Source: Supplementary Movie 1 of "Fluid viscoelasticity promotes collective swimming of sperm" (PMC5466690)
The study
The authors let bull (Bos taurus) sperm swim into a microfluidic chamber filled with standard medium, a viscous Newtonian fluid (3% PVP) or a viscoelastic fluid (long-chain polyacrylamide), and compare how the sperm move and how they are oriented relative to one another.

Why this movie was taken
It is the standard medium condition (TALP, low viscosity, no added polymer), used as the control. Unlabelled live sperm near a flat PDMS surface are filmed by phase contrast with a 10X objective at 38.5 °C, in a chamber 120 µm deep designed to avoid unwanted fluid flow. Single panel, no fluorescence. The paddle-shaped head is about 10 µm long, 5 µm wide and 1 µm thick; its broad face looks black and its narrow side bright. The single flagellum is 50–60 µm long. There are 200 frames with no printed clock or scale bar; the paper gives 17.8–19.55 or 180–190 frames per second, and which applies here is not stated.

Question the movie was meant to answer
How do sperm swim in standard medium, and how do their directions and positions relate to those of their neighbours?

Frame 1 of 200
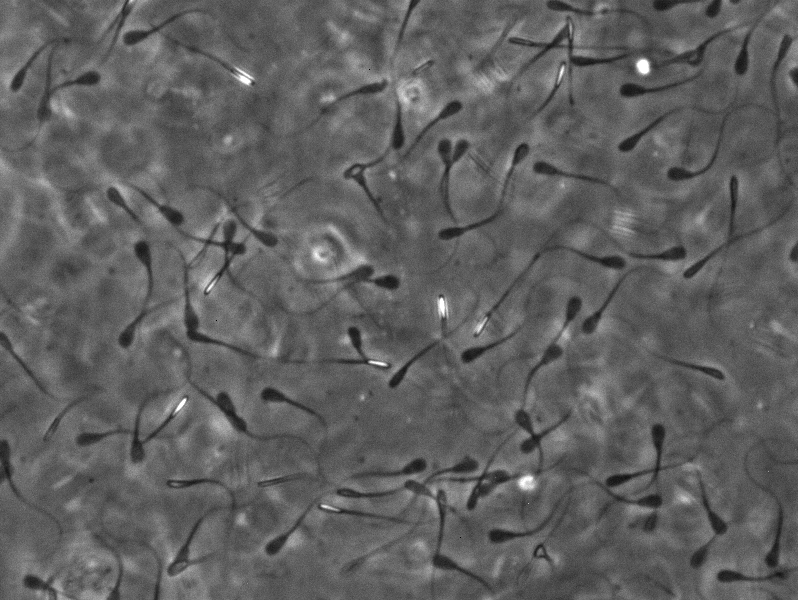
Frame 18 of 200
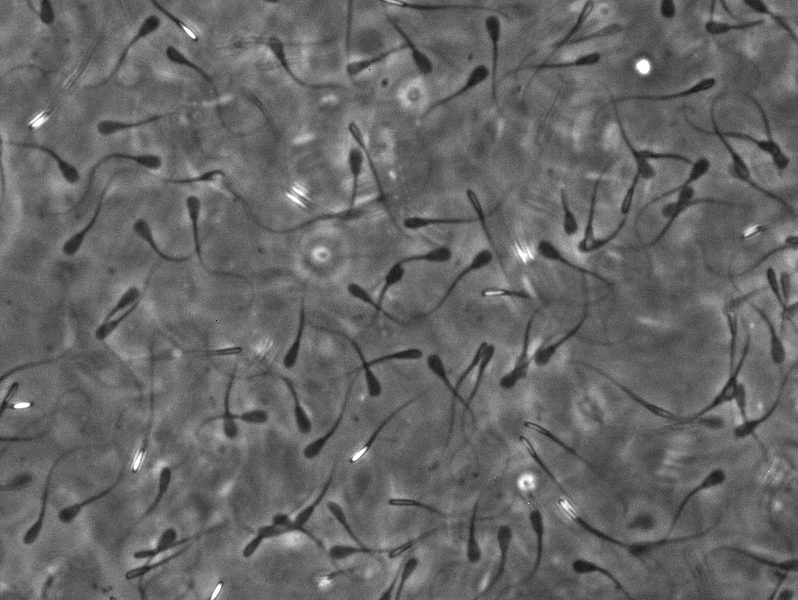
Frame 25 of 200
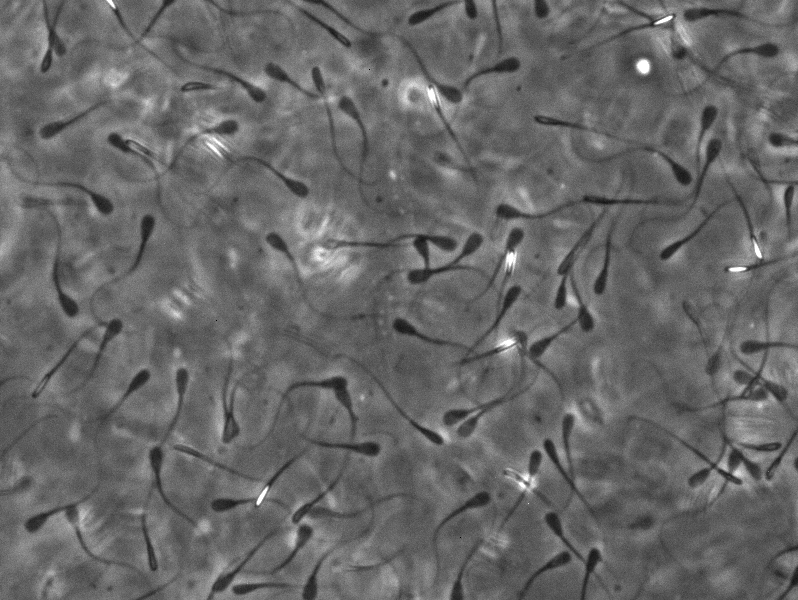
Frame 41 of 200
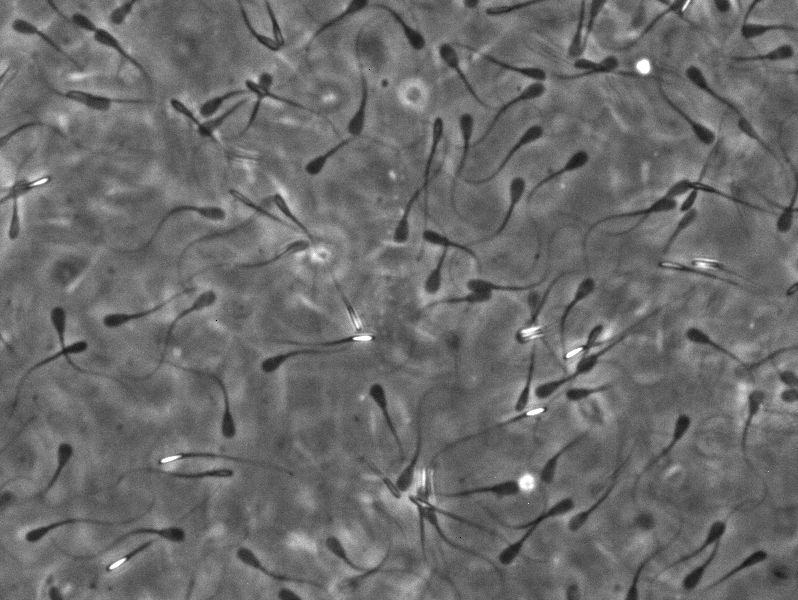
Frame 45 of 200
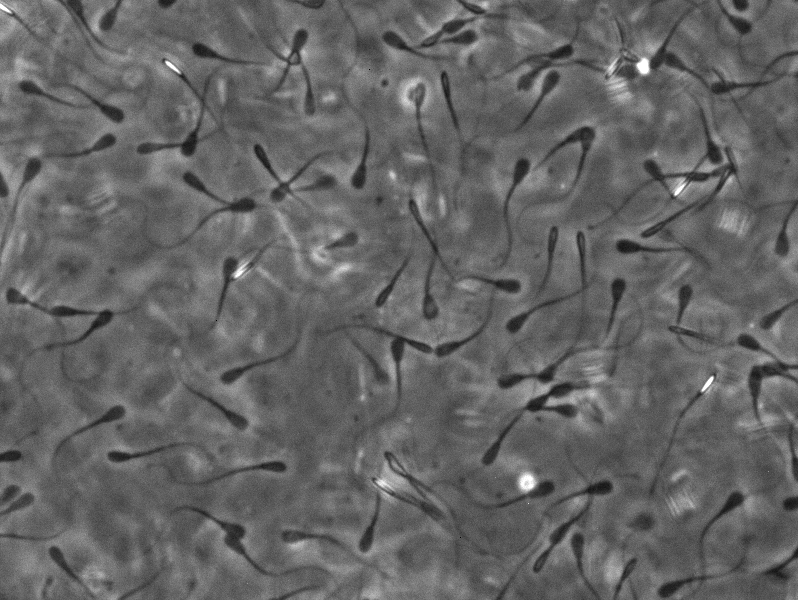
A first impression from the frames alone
Two swimming modes: flat sperm curve one way and swim at about half the speed of rolling sperm. Measured in my summary: 90 tracks that almost never show a bright edge move at roughly half the speed of 55 edge-showing tracks. They mostly curve counterclockwise as displayed, by about 2° per frame, while the edge-showers have no net turn. Examples are the broad-faced curving cell at 45–54 and the co-curving slow pair at 158–180. Other work reports circling in non-rolling bull sperm and slow slithering at surfaces. A shared handedness within one control field therefore suggests a wall-bound chiral mode alongside a rolling, straight mode. What is new for this study is that the control population may be a mixture, so average speed and alignment would depend on the flat fraction. One slow cell below the upper-right particle (85–103, identity not certain) may bend the other way, so the rule is probably not absolute.

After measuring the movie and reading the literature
Non-rolling bull sperm swim slower, curve one way
In one control movie, bull sperm whose heads stay flat swim about a third slower than rolling sperm and mostly curve counterclockwise as displayed (77 of 100 tracks), matching a surface swimming mode already described for bull sperm.

The first reader claimed that control sperm include slow, flat-headed cells curving one way and fast, straight rolling cells. The association holds in this one movie; parts of the story built on it do not, or cannot be tested.

What failed comes first. Speed is not bimodal: one component fits best, so two discrete modes are not shown. The quoted co-curving pair does not co-curve. Handedness is not absolute: 11 of 46 long flat tracks turn the other way, and the slowest flat cells show no bias (9 of 17). Focal height, fast imaging and the opposite wall, the reader's own tests, cannot be done here. Whether neighbour alignment depends on the flat fraction was not tested.

What is seen: among strict tracks, 77 of 100 flat ones turn counterclockwise as displayed, against 36 of 83 rollers (Fisher p=4e-6). Flat cells swim at 0.66 of the rolling speed (95% interval 0.61-0.71), not half. Counting only cells present at single moments gives 11/14 to 15/19 counterclockwise, so broken tracks do not create the result. It survives linker changes, reversed time, field halves, headings and speed matching, and flips when the movie is mirrored.

One artefact blurs the classes. Edge-on views recur about 18 times per second, near the likely frame rate, so 10-21% of simulated rollers look flat over 12 frames and 4-8% over 30. This cannot slow cells or turn them one way.

One track appears to switch: flat, slow and counterclockwise until about frame 170, then rolling, about twice as fast and straight. It is a single case with an earlier uncertain crossing.

The PVP movie repeats the bias (69 of 83). The polyacrylamide movie has the opposite one (52 of 158), also in isolated cells (29 of 77). That goes against a universal rule, but one movie per fluid and an unknown wall make it only a lead.

The best explanation is surface slithering with an asymmetric beat that rolling would average out. Wall contact and beat shape are inferred. The source paper says bull sperm in basic medium either roll or beat in a plane, and its supplement says rolling dominates there. Its four figures give no flat fraction, speed split or handedness for this condition. Nosrati and colleagues already reported slower, mostly counterclockwise slithering in bull sperm at low viscosity, and Zaferani and colleagues gave the mechanism. What remains is a caution: flat cells supplied about half of the strict tracked frames, inflated because they are easier to follow, so a single control speed may average unlike swimmers.

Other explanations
1. Stroboscopic aliasing: edge-on views occur about 18 per second if Movie 4 runs at 180-190 frames/s (bright at frames 7, 17 and 26; published roll rate 9.0±2.0 Hz), near the likely 17.8-19.55 frames/s. For: alternate-frame edges in track 2877; simulated rollers pass as flat in 10-21% (12 frames) or 4-8% (30 frames). Against: it does not make cells slower or turn one way. As main cause 0.04; certain to contaminate the classes.
2. Linking errors inflate roller speed. For: visible jumps in some roller tracks, tight gate keeps few rollers. Against: tight gate still gives 10-11 against 7 px/frame, and turning rests on flat tracks. 0.04 as main cause; may exaggerate the ratio.
3. Weak or partly attached cells. For: pinned cells exist. Against: bias is absent in the slowest flats (9/17) and present at 5-13 px/frame. 0.03.
4. Drift, flow or optics. Against: static particles, all headings and both halves biased, mirror control. 0.01.
5. Continuum of roll rates with no separate modes. For: single-component speed, graded edge fraction. Against: large zero-edge class, but the flat cut is mine. It refines, not replaces, the explanation; not excluded.

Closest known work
Nearest: PMC4667638 (Nosrati 2015, passages opened). Bull sperm slither within 1 µm of a surface even at low viscosity; path speed 41% lower than bulk swimmers; over 74% CCW from below (n=170); intermittent about 1 s; beat asymmetry and wave handedness given as cause. Same: slower, mostly CCW, intermittent surface mode. Differs: raw semen for the handedness, TIRF, comparison with bulk swimmers. What is left: the same pattern inside this paper's TALP control, and one apparent switch on film.
PMC8387022 (Zaferani 2021, opened): rolling bull sperm go straight, non-rolling ones circle; infrequent rolling flips the turn sense. Same mechanism.
PMC13187331 (2026, opened): roll rate 9.0±2.0 Hz, switching between rolling wandering and non-rolling circling in PAM with caffeine; 85±11% of pillar-trapped cells CCW, against the weak opposite sign I see in PAM.
PMC4354980 (Babcock 2014, abstract only): mouse; non-rolling cells circle.

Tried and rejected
Blob detection picked up midpieces; a template detector without a contrast floor fired on background; fixed in a check. Position, heading, time, linker gate, seed speed and time direction rejected as causes. Aliasing simulated, kept as contamination. Of seven automatic switch candidates only track 2877 was kept; 2877 and one other track were inspected as image strips, the rest judged on numbers. Speed bimodality tested and not found. Clustering as the cause of the PAM sign rejected: isolated cells show it too. No µm/s conversion: frame rate not stated and scale not measured.

